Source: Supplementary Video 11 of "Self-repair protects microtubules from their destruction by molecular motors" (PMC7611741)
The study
The authors use purified proteins in vitro, without cells, to test how working molecular motors (kinesins and dynein) affect the lattice of microtubules not stabilised along their length.

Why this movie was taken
It is part of a two-colour gliding assay. Kinesin-1 fixed to the glass propels microtubules when ATP is present. The microtubules are red: the central GDP shaft is dim (3% labelled tubulin) and the stabilised GMPCPP ends are bright (20%); isolated bright seeds can also be present. They were exposed to 14 µM free green tubulin for 30 min, which was then washed out and replaced by unlabelled tubulin with ATP before filming. Columns: green tubulin channel (labelled "incorporated tubulin"), red channel ("microtubule shaft"), merge. The four rows appear to be separate fields; the paper does not say how they differ. TIRF microscopy, one image per second, clock 0 to 30 s. Scale bar 20 µm.

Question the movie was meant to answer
After the green tubulin is washed out, is any green signal associated with the red microtubules, and if so where, and how does it behave over time?

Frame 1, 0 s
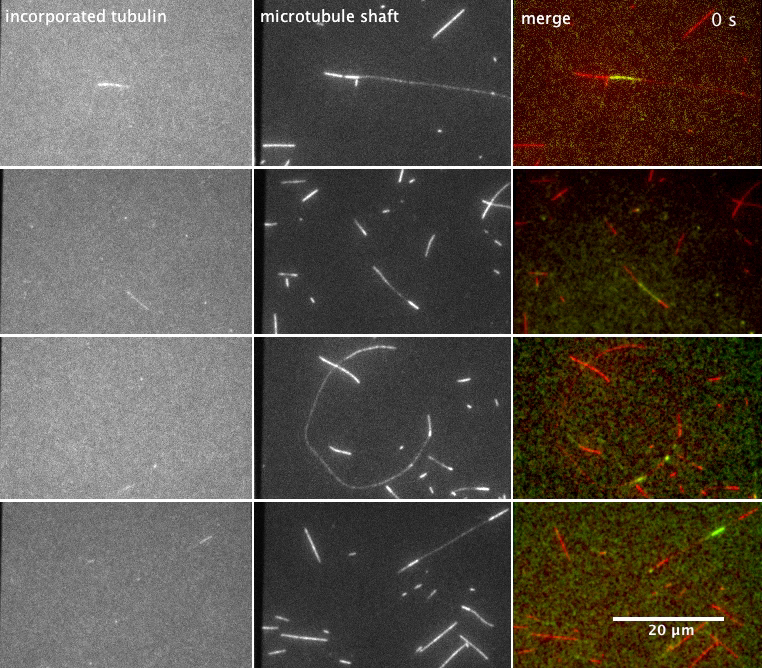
These are microtubules, hollow polymers of αβ-tubulin dimers, lying on kinesin-1 fixed to glass. With ATP, each motor steps toward the plus end, so the microtubule should glide with its minus end leading. GMPCPP ends, bright in the shaft channel, protect the dim GDP shaft from disassembling at its tips, but along its length the shaft has only its own lattice contacts to hold it together. If dimers are lost there, free tubulin could fill the gaps. The second-label tubulin, now washed out, tests for that.

At 0 s that label remains in discrete stretches, while most stabilised pieces and most of the three longer shafts show none above background. In the top field a stretch about 5.5 µm long, some 700 dimers per protofilament, lies on GDP shaft next to a bright end. In the second field a fainter stretch fills the whole dim shaft, about 5 µm, between the brighter ends. The looped microtubule has a weak patch and a spot, and the bottom microtubule a short patch within its shaft. Shaft signal continues beneath the top stretch and the bottom patch at about the level of the neighbouring shaft, so original polymer is still there. This favours exchange of some dimers within the lattice over growth of new polymer, although a faint signal at the bottom microtubule's other tip could be end addition.

An overlying polymer could look similar. A single frame cannot show gliding; incorporated patches should travel with their shafts.

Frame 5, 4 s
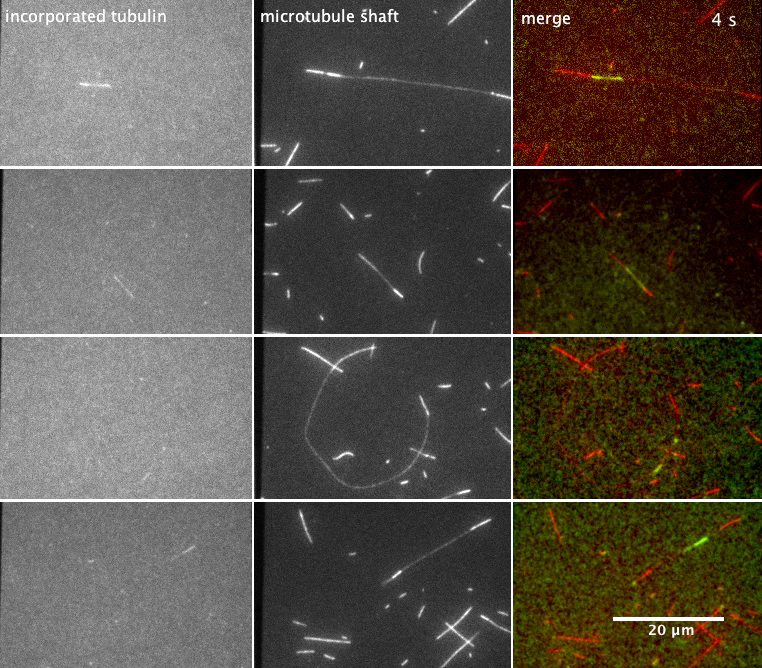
Kinesin-1 is now driving gliding, and the second-label tubulin travels with the microtubules. In all four fields, stretch and shaft advance together by roughly 3.5 µm, about 0.9 µm/s, or some 110 dimer-length (8 nm) steps per second. On the looped microtubule, patch and spot follow the same curved track as the shaft, keeping their spacing. Several isolated spots of this label stay put, so the moving stretches are attached to the polymer. Most of these fixed spots have no shaft signal, as expected of tubulin stuck to glass, but one in the bottom field carries both labels and is probably a held or motor-poor seed.

In the top field, a short seed that crossed the long microtubule beside its labelled stretch glides away across it, while the stretch stays beside the GMPCPP segment; that seed was not its source. Patch lengths do not visibly change, fitting dimers locked into the lattice, though a tightly bundled polymer is not excluded.

The faint signal on the bottom microtubule also moves, at its leading, presumably minus, tip, which fits end addition. Co-movement alone does not show whether motors caused the incorporation.

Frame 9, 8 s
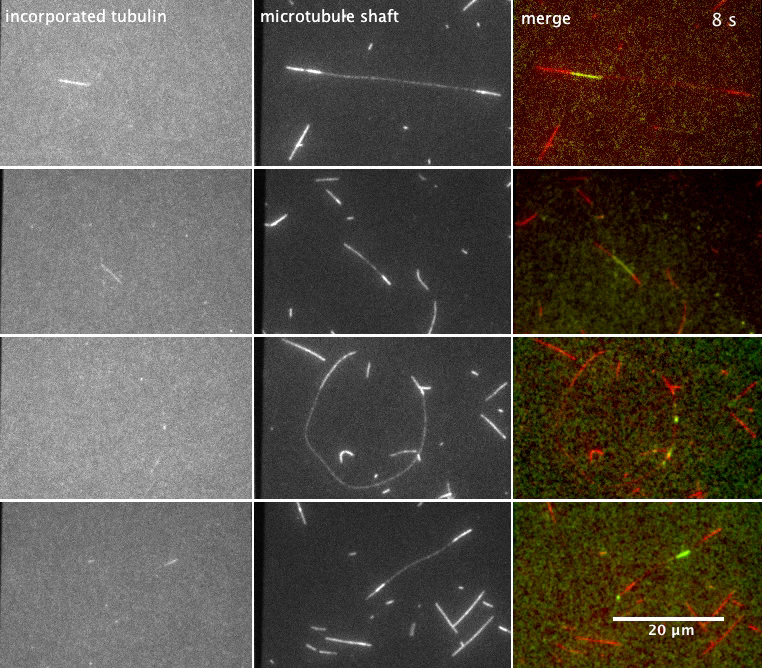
Kinesin-1 keeps driving the microtubules at about 0.8–1 µm/s, and the incorporated tubulin still rides with them: the top stretch advances almost 4 µm and stays about 5.5 µm long beside its leading GMPCPP end. The patches also bend with their shafts. The second microtubule bows and its patch curves to match, and the bottom shaft flexes while its patch stays in line. Motors pushing unequally along a shaft probably cause this bending. Such conformity fits lattice dimers, though a bundled polymer might also bend.

Bright GMPCPP ends mostly show no signal in the incorporated-tubulin channel, arguing against bleed-through. Patches lie near the leading end on two microtubules (top, loop) and near the trailing end on the other two, so no single end explains them. The bottom microtubule's leading-tip spot persists, still fitting end addition.

On the loop, a short seed slides over the patch, adding overlap without displacing it. Inside, another seed curls almost in place, probably with its front snagged while motors push from behind.

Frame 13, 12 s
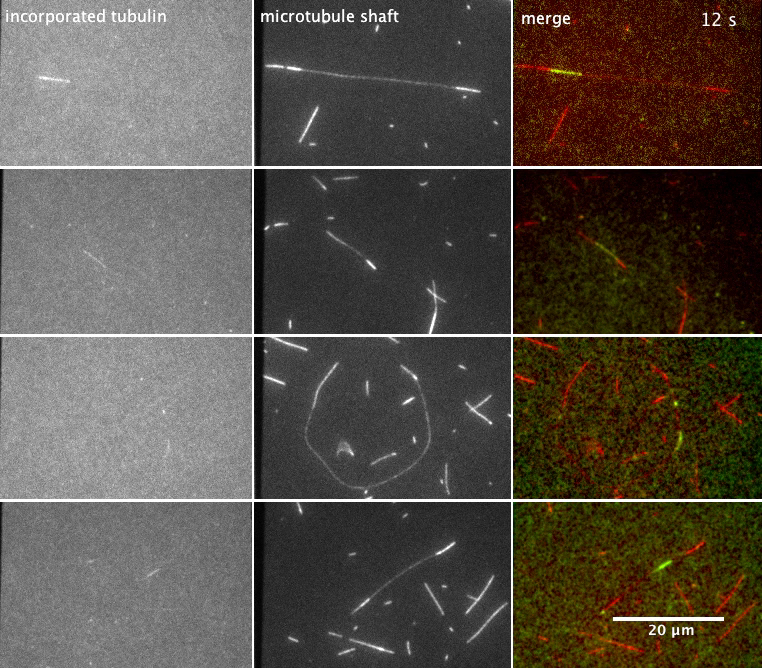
Kinesin-1 still drives gliding at about 0.9 µm/s, and the incorporated tubulin follows both the advance and the reshaping of each lattice. The loop gives the clearest test. The seed that lay over its patch has glided away toward the loop's interior, yet the patch continues up the shaft, about 7 µm behind the spot. So the patch belongs to the long microtubule and not to the crossing seed, as in the top field. The labelled arm of the loop bows slightly outward, probably as motors behind push faster than the front advances, and the patch bends with it.

The bottom shaft relaxes from an S into a single arc, its patch still in line. No patch clearly lengthens, fades or slides along its shaft, as expected of dimers held in the lattice.

Inside the loop, the curled seed now appears smeared into a fan. It probably swung during the exposure, releasing some of the bending built up by motors pushing behind a snagged front.

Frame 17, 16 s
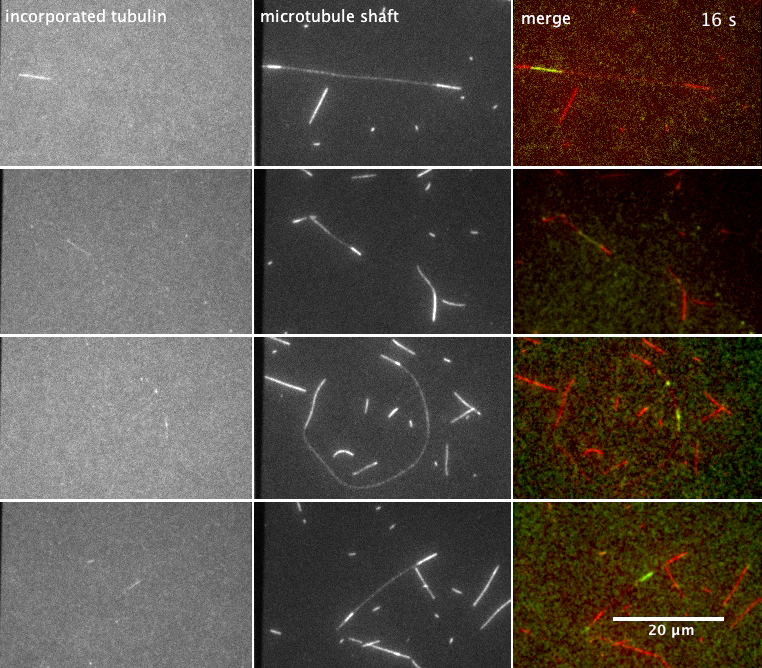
Kinesin-1 keeps the microtubules gliding at about 0.9–1 µm/s, and each stretch of incorporated tubulin stays fixed to its own shaft. On the loop, the patch and spot advance 3.5–4 µm and remain roughly 7 µm apart. Both the patch and the second microtubule's stretch straighten as their shafts lose curvature. No stretch clearly spreads or fades, which fits dimers held by lattice contacts.

In the bottom field, a seed without the second label drives its leading tip against the shaft next to the trailing GMPCPP end. The patch lies several micrometres ahead of this contact and was already present, so this encounter did not create it. The double-labelled spot in that field remains in place.

Inside the loop, the curled seed has opened from a hook of about 1 µm radius into an arc of about 2 µm. Its leading tip has not moved since the curling began, so the front is still held while motors push the rear.

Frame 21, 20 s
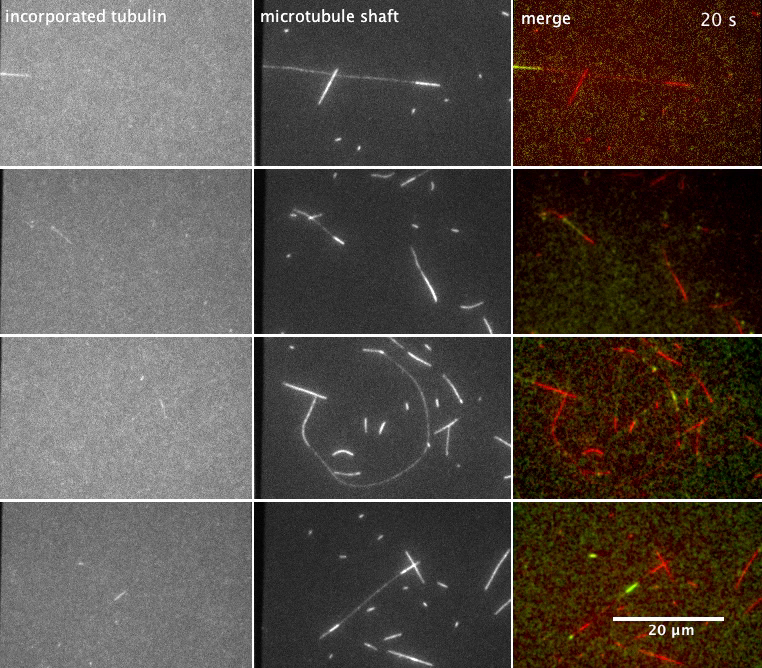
Kinesin-1 keeps gliding the microtubules, and the incorporated tubulin behaves as part of each lattice. The top stretch advances about 3.5 µm as its GMPCPP front leaves the field, and the loop's patch and spot still sit about 7 µm apart. In the second field, the front of the shaft runs into a seed gliding the other way at about 16–18 s, crosses it, and emerges beyond it by 20 s. The shaft keeps its length of about 10.5 µm and the stretch keeps its distance from the trailing end, so the encounter neither shortens the microtubule nor moves the label.

Seeds also cross the top shaft and the bottom microtubule's trailing GMPCPP segment. Neither crossing halts the microtubule or leaves detectable new label, as expected once free labelled tubulin is gone.

The bottom field's double-labelled spot starts gliding after about 17 s, both labels together. This supports a briefly held seed, probably freed by its motors, and its label could be end growth. The curled seed inside the loop remains held.

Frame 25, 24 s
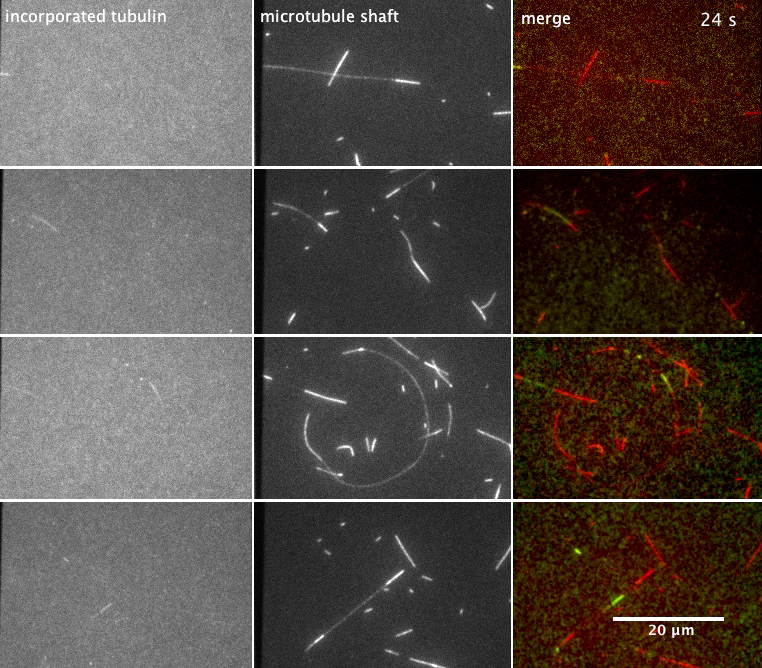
Kinesin-1 keeps every microtubule gliding at about 0.9 µm/s, and the incorporated tubulin remains fixed in each lattice. The top stretch is carried out of the field with its shaft. On the loop, patch and spot still sit about 7 µm apart. In the second field the shaft, now clear of the crossing pieces, follows an arc, and the stretch bends along it while still ending at the trailing GMPCPP segment.

In the bottom field, microtubule and crossing seed separate, each on its own track, with no label gained or lost. The freed double-labelled seed speeds up from about 0.5 to 0.9 µm/s, the pace of its neighbours, probably as more motors engage it.

Another candidate is now clear at the loop: a long, leading GMPCPP segment trails a faint stretch of incorporated tubulin, and from about 23 s a second GMPCPP piece enters in line behind. This could be a heavily exchanged GDP shaft, but growth from the seed followed by end-joining would look the same.

The curled seed tightens into a hook again, because its front is still held.

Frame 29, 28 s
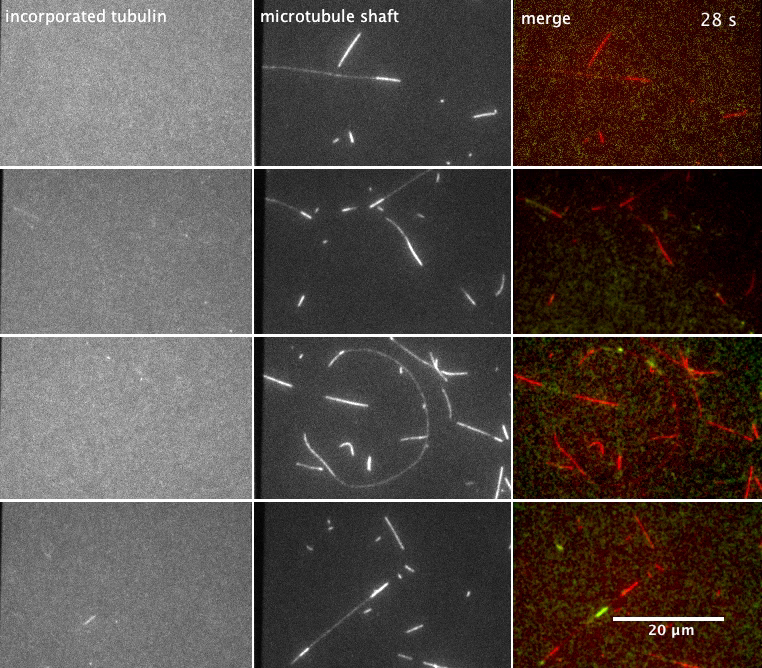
Kinesin-1 keeps each microtubule gliding at about 0.9 µm/s, and the incorporated tubulin still moves as part of the polymer. The second field's stretch keeps its place against the trailing GMPCPP end as the front of its shaft leaves the field, and the bottom patch advances about 3.5 µm while its microtubule stays near 22 µm long. Motor transport therefore neither shortens these shafts nor visibly strips out the label. The loop's patch, now passing a fixed spot of the same label, is hard to outline, but its signal along the shaft is about as strong as at 20 s and it still lies roughly 7 µm behind the co-moving spot.

Of the candidate at the loop, at least 5 µm of the rear GMPCPP piece has now entered. The front and rear segments keep a nearly constant gap of about 6 µm, bridged by second-label tubulin, so one polymer probably links them. The bridge shows almost no original-shaft signal, whereas the loop's GDP shaft is visible both beside and beneath its patch. This favours new growth and end-joining over lattice exchange here.

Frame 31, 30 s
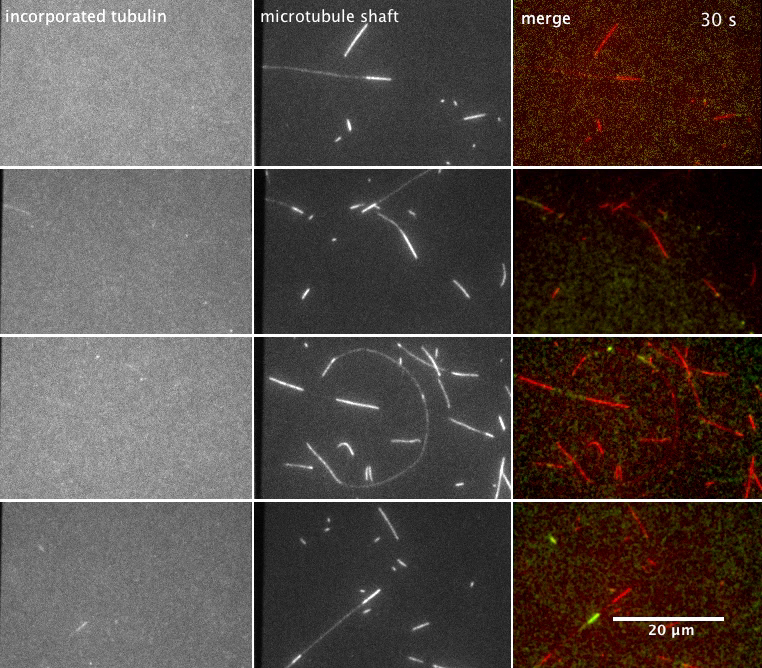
Kinesin-1 keeps gliding the microtubules at about 0.9 µm/s to the end of filming, and the second-label tubulin still moves with them. The second field's stretch and the bottom patch each advance nearly 2 µm with their shafts. The loop's patch moves clear of the fixed spot, still a short line about 7 µm behind its companion, so it too stays in the polymer.

The candidate inside the loop has now entered completely: two GMPCPP segments, each 6–7 µm long, move together across a constant gap of about 6 µm. This strengthens the case for one linked polymer, but end-joining remains likelier than lattice exchange.

Overall, the stretches travel, turn and bend with their shafts, up to about 25 µm in 30 s, as expected of dimers held in the lattice. Incorporation preceded filming, and without a motor-free comparison this movie cannot show that kinesin-1 caused it.

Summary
Surface-bound kinesin-1 hydrolyses ATP and steps toward plus ends, so microtubules should glide minus end first. GMPCPP ends protect the tips, leaving the GDP shaft held by lattice contacts. Labelled tubulin supplied before filming marks where dimers were added.

At 0 s that tubulin forms discrete stretches in GDP shafts, one main stretch per microtubule. The top shaft also carries a second, about five times weaker stretch some 2.5 µm long, roughly 4 µm ahead of its trailing GMPCPP end; it shows when frames from 4 to 18 s are averaged along the moving shaft. From 0 to 30 s the followed microtubules glide at about 0.8–1 µm/s. Their stretches advance with them, curve with the bowed second shaft at 8 s, and travel round the loop about 7 µm behind a co-moving spot. Crossing seeds leave without taking the label (4 and 12 s). The second shaft's front crosses an oncoming seed at 16–20 s and the shaft keeps its length of about 10.5 µm. The top stretch leaves the field at about 24 s. No tracked shaft visibly breaks or depolymerises, and no stretch clearly grows, spreads or disappears while in view.

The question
Yes. After washout, labelled tubulin remains in discrete stretches about 3–6 µm long within GDP shafts, while most GMPCPP segments show none above background. Most of the three longer shafts is also unlabelled, but in the short second microtubule the label fills the whole dim shaft. The stretches move and bend with their shafts at fixed distances from the ends, as expected of dimers held in the lattice. Frames from 0 to 16 s show this best, with the second, loop and bottom fields confirming it through 30 s.

The movie answers the stated question clearly for association, position and behaviour. It supports lattice incorporation well, because in the top, loop and bottom microtubules the original shaft signal continues beneath the label at about the level of neighbouring shaft. New polymer grown from an end and joined on would lack that signal. It also suggests that only some dimers were replaced; in a similar assay incorporation typically spanned 1–3 protofilaments (PMC13159159). A polymer lying over the shaft is not excluded. The movie cannot show when dimers entered or whether motors caused it. In that other work, gliding microtubules incorporated tubulin along about ten times more of their length than static ones (PMC13159159).

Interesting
1. Two GMPCPP segments glide across the loop's interior, joined by about 6 µm of labelled tubulin with almost no original-shaft signal (24–30 s), unlike the stretches in the four main microtubules. This probably reflects seed growth and end-joining, which could mimic exchange (moderately sure). Filming during the labelled incubation would show it directly.

2. The top stretch abuts the GMPCPP segment (0–16 s), the second field's fills the shaft up to its bright ends, and the bottom patch stops about 2 µm from one, but the loop's patch lies about 8 µm away. Pre-existing defects, perhaps at GMPCPP–GDP junctions, might seed exchange that then spreads. This is a guess from four chosen fields. Mapping many stretches against junctions and previously imaged defects, with and without motors, would test it.

3. A seed inside the loop has its leading tip pinned at one point while motors push its rear. It alternates between a hook of 1–1.5 µm radius (8–14 and 24–28 s) and a shallower arc of 2–2.5 µm (15–22 s), without visibly breaking. I am sure of the pinning and bending, less of what holds the tip. In another assay, kinesin-driven buckling of microtubules held at one end gave incorporation along about five times more length than free gliding (PMC13159159). This piece is GMPCPP throughout, so a pinned, capped GDP shaft in labelled tubulin would be the fair test here.

